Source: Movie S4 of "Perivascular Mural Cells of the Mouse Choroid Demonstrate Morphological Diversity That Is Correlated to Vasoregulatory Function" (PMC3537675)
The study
The authors use albino transgenic mice in which the α-smooth muscle actin promoter drives GFP, so that smooth muscle cells and pericytes around choroidal vessels fluoresce. They describe these cells at different levels of the choroidal vasculature and test how they behave when drugs are applied.

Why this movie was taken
It is one of the live drug tests. A freshly isolated, flat-mounted sclera-choroid explant is kept at 32°C in flowing oxygenated Ringer's solution and imaged by confocal microscopy (40× objective) through the RPE layer. The vessel tested is a choroidal arteriole ("type 2" in the paper). GFP (green) fills the cytoplasm of the mural cells; it is not a calcium sensor, and the endothelium is not labelled. Each frame is probably a maximum projection of a z-stack, as in the methods. Single panel. BAPTA (10 µM), a calcium chelator, is added to the bath and then washed out; printed labels run from "Baseline" to "40 minutes Wash". The time points are separate, and even spacing is not stated. Scale bar 30 µm.

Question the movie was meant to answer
Does vessel diameter change when the calcium chelator is applied and after it is washed out, and if so, how?

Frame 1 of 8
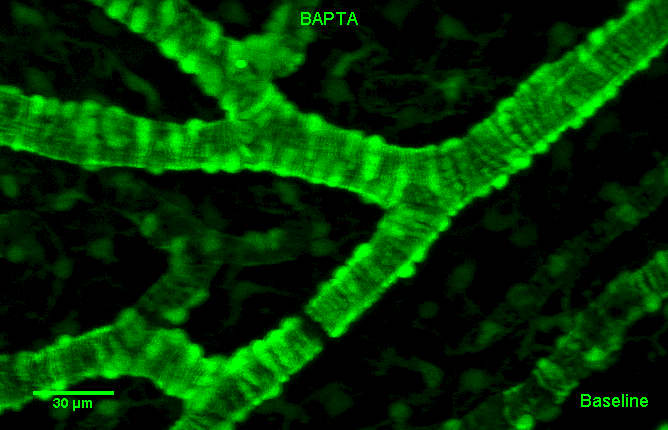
Smooth muscle cells wrap these choroidal arterioles in a nearly continuous sleeve, and their cytoplasmic GFP shows it as close-packed bands running around the vessel. The beads along both edges are probably the thicker, nucleus-containing parts of the cells, seen where they curve round the side. The unlabelled endothelium lies inside, so the outer width of the sleeve stands in for vessel diameter. In arterioles generally, Ca²⁺ entering the cytoplasm or released from stores activates calmodulin and myosin light-chain kinase. Myosin then pulls on actin, and because the cells lie circumferentially, their shortening narrows the lumen.

BAPTA tests whether such Ca²⁺-dependent tone is holding the vessel at its present width: if it is, chelation should relax and widen it, and washout should let tone return. At 10 µM it would bind little of the millimolar Ca²⁺ usual in Ringer's, so a strong effect would suggest a cell-permeant form acting inside the cells. Blood pressure is probably lost in the explant, so little may push a relaxed wall outward.

At baseline the sleeves are fairly even, about 24 µm across in the main trunk and 20 µm in the lower branch, with no focal constriction. The lower branch has a break about 5 µm wide in its sleeve, where only faint GFP remains. Resting tone cannot be judged from this frame alone.

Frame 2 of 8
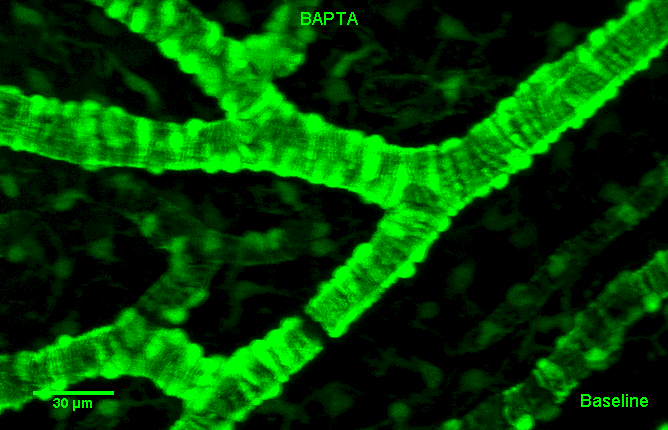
The smooth muscle sleeve holds its width through this second baseline time point, so the arterioles are at a steady diameter before the drug arrives. The trunk, its branches and the fork between them keep the same outlines, and individual cell bands and edge bulges stay in register, with no sign that cells have shortened around the vessel or slid along it. Spontaneous vasomotion is therefore not evident, although two separate time points could miss rapid or rhythmic contractions. A steady width also fits either constant tone or an already slack wall.

GFP looks brighter along the sleeves, but without any narrowing this is more likely a change in imaging than contraction, and it cannot report Ca²⁺. The break in the lower branch keeps its sharp edges and width, which suggests a stable feature of the wall, perhaps a missing muscle cell or one not expressing GFP, rather than a passing contraction.

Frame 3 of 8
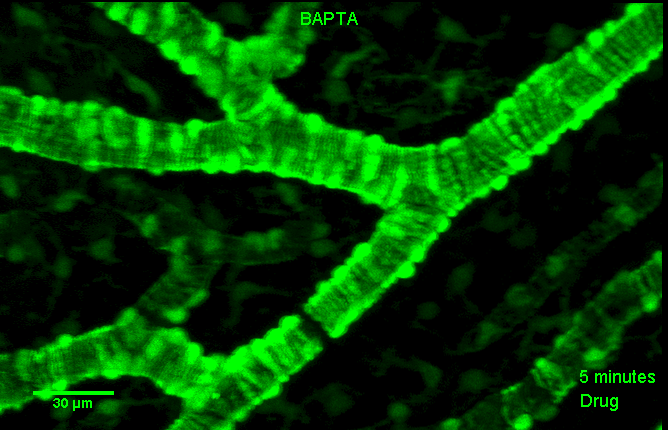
Five minutes into BAPTA, the arterioles have not constricted, and their smooth muscle sleeve has become very slightly wider: about 1–3%, or roughly half a micrometre, along the trunk and its main branches. The step is too small to catch by eye, but the two baseline time points agreed more closely than this. The same cell bands and edge bulges remain in order, so no muscle cell has visibly slid or detached. The dimmer, more patchily covered vessels show no clear response of their own, and the break in the lower sleeve persists, further support for a fixed feature of the wall.

The timing and direction fit a slight relaxation after Ca²⁺ is chelated, but a small deformation of the explant when the bath is changed could do the same. If Ca²⁺-driven myosin activity had been holding these vessels narrow, a larger widening might be expected. Little resting tone, an unpressurised wall that cannot stretch after its muscle relaxes, or slow drug entry could each keep the change small. Cell-permeant BAPTA may need long loading: one study of mouse nerve-muscle preparations used an hour (PMC7139400).

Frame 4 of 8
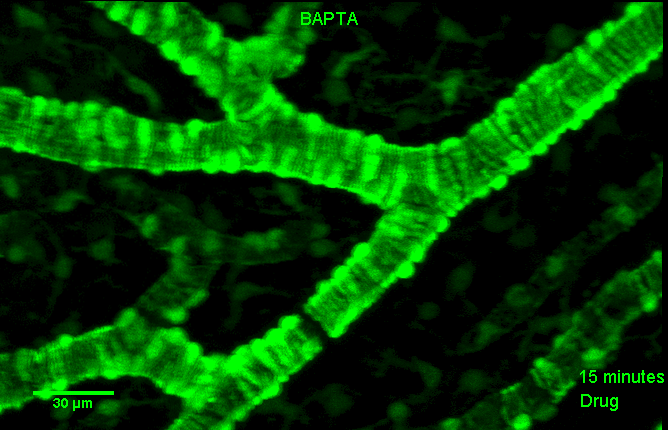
Fifteen minutes into BAPTA, the arterioles hold the width they had at five minutes: the smooth muscle sleeve is still only about 1–2% wider than at baseline along the trunk and branches, and no stronger relaxation or constriction has developed. The same bands and edge bulges can be matched cell for cell. The sparsely covered neighbouring vessel also keeps its general outline and the open spaces between its GFP-positive cells, so its mural cells have not visibly shortened or spread.

Ten more minutes without a growing response weakens slow drug entry as the explanation, though it does not exclude it, because the drug's form and the Ca²⁺ level inside the cells are unknown. A small, early step that then stops could be the loss of a little tone, or a one-time shift of the tissue. Low resting tone looks more likely than strong tone, but a relaxed wall with no pressure to stretch it would look the same. The muscle cells also stay closely packed, with none rounding up or pulling away, so the chelator has caused no visible loss of wall integrity.

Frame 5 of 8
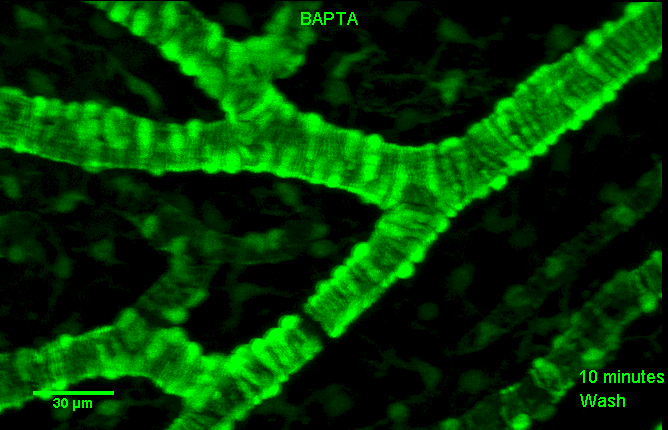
Ten minutes into washout, the smooth muscle has not tightened again: the sleeve stays about 1–2% wider than at baseline along the trunk and branches, just as it was in the drug. The same bands and edge bulges line up with those seen in BAPTA, the sparsely covered neighbouring vessels keep their cells and gaps, and the break in the lower sleeve is still there.

Washout adds a different kind of evidence. A slack wall could hide relaxation, but muscle cells can shorten without pressure to help them, so a strong rebound of Ca²⁺-driven contraction should have narrowed the vessel. None is visible, so removing the chelator has not triggered a Ca²⁺ surge large enough to constrict it. The slight widening has not reversed either, as it should if it came from lost tone and the drug were fully gone. If BAPTA was given in its cell-permeant form, however, it is trapped inside cells after its esters are cleaved, so ten minutes of rinsing may not have freed their Ca²⁺. The later wash points allow more time for recovery.

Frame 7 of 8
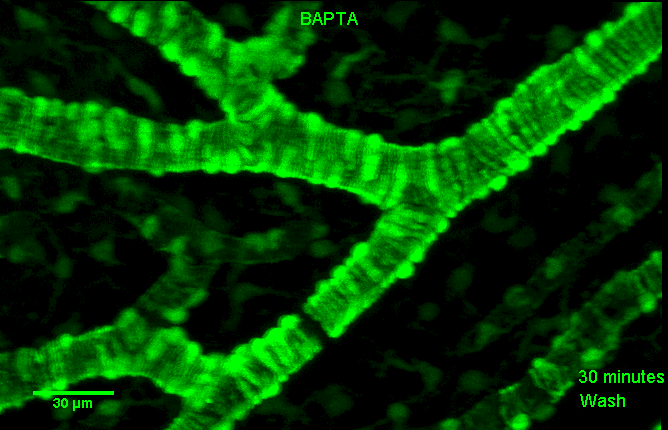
By 30 minutes of washout, the smooth muscle shows no delayed constriction and no return to its baseline width: the arterioles remain about 2–3% wider than before the drug, as they were after 20 minutes of rinsing. The same cell bands and edge bulges remain paired across the vessel, and the sparsely covered neighbours keep their cells and gaps.

Twenty more minutes of rinsing since the 10-minute point makes a slow return of strong tone less likely, although chelator trapped inside the cells could still be buffering Ca²⁺. A slight widening that outlasts the drug may be a small lasting relaxation or slow settling of the tissue. The simplest reading is that these arterioles had little Ca²⁺-dependent tone to lose or regain. This fits an unpressurised wall: cannulated hamster arterioles develop significant myogenic tone only above about 20 cm H₂O (PMC8339585).

The muscle cells also keep their cytoplasmic GFP, which would leak from badly damaged membranes, so widespread cell death probably does not explain the weak response. Intact membranes do not prove that the contractile machinery works, however, and this movie includes no constrictor to test it.

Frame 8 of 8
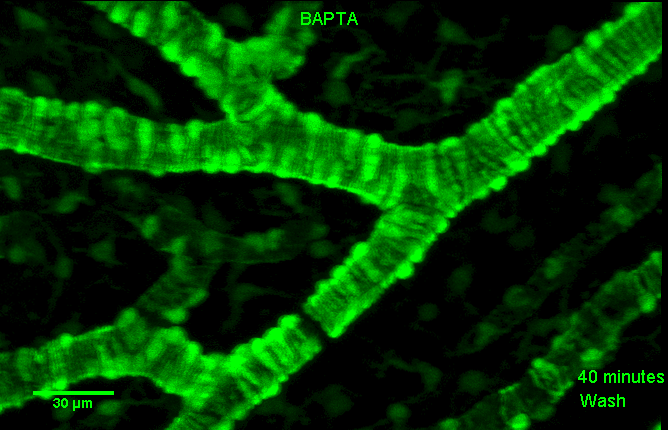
The arteriolar smooth muscle ends the test without constricting or regaining its starting width: by 40 minutes of washout the sleeve is about 2–4% wider than at baseline along the trunk and branches, less than a micrometre. The same cell bands and edge bulges remain, and the break in the lower sleeve is still open. The slightly dimmer GFP affects cells without any change in their arrangement, so it is probably bleaching or focus rather than a response.

For these vessels, BAPTA and its removal bring no diameter change obvious to the eye. The small widening first seen in the drug has crept on through the wash, and the surrounding tissue has also shifted slightly in shape, so slow settling of the explant is at least as likely as relaxation. Little resting Ca²⁺-dependent tone remains the simplest explanation, but Ca²⁺-independent tone, for instance through Rho-kinase holding myosin phosphorylated, could also survive chelation. Whether BAPTA lowered Ca²⁺ inside the muscle is untested here. Because a contracting wall thickens inward, the outer width also underestimates changes in the unlabelled lumen, so a small response there could be missed.

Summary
Circumferential smooth muscle cells ensheath these choroidal arterioles almost continuously. In arterioles generally, a Ca²⁺ rise activates myosin through calmodulin and myosin light-chain kinase, so the cells shorten and narrow the lumen; lowering Ca²⁺ should relax them. αSMA-driven GFP shows where the cells lie and how wide their sleeve is, but not their Ca²⁺ or force.

At two baseline time points the trunk was about 24 µm across and steady. At 5 minutes in BAPTA the trunk and main branches were about 1–3% wider, roughly half a micrometre, with no further gain at 15 minutes. At 10, 20, 30 and 40 minutes of washout no rebound constriction appeared; the slight widening stayed and crept to about 2–4%. The same cell bands and edge bulges persisted. The cells stayed attached and kept their GFP, arguing against gross damage. The sleeve therefore behaved as a nearly quiet wall, probably with little Ca²⁺-dependent tone, although lost pressure could conceal relaxation.

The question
No diameter change obvious to the eye followed BAPTA or its washout. Frames 1 and 2 give the baseline, frames 3 and 4 the drug at 5 and 15 minutes, and frames 5 to 8 the wash at 10 to 40 minutes. The method can show a real response: in the companion endothelin-1 movie, a choroidal arteriole narrows by about 5–8% at 5 minutes and 9–14% at 15 minutes. The 1–3% step in BAPTA is far smaller and opposite. It appears between the last baseline and the first drug point, as slight relaxation would, but it does not reverse on washout and continues to creep, so settling of the explant is not excluded. The movie does not settle why the response is so weak. Low resting tone, Ca²⁺-independent tone, an unpressurised wall and insufficient chelation inside the cells all remain possible. The lumen was not measured, brief contractions could fall between time points, there is no drug-free time control, and this is one preparation.

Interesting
First, the lower branch has a sharp-edged break about 5 µm wide in its GFP sleeve that persists throughout, with only faint GFP in it. A muscle cell may be missing or may not express the transgene; a non-fluorescent structure crossing above is also possible. I am confident it is stable, but unsure of its cause. αSMA and endothelial staining would distinguish these.

Second, at the upper side-branch origin, the regular bands give way to crowded, less ordered GFP-positive cells where the side branch splits into two arms, one dimmer and probably at another depth. The muscle cells may change direction to wrap the division, and such an arrangement could control inflow, but overlap in the projection could imitate it. This is a tentative idea; single-plane reconstruction, then local constrictor application under pressure, would test it.

Third, neighbouring muscle cells differ in GFP brightness, and the brighter bands keep their identity throughout. This could reflect stable differences in αSMA promoter activity, or simply cell thickness; I am moderately sure it is not a drug response. A second, constitutive cytoplasmic reporter for ratio imaging, with αSMA staining, would separate these.

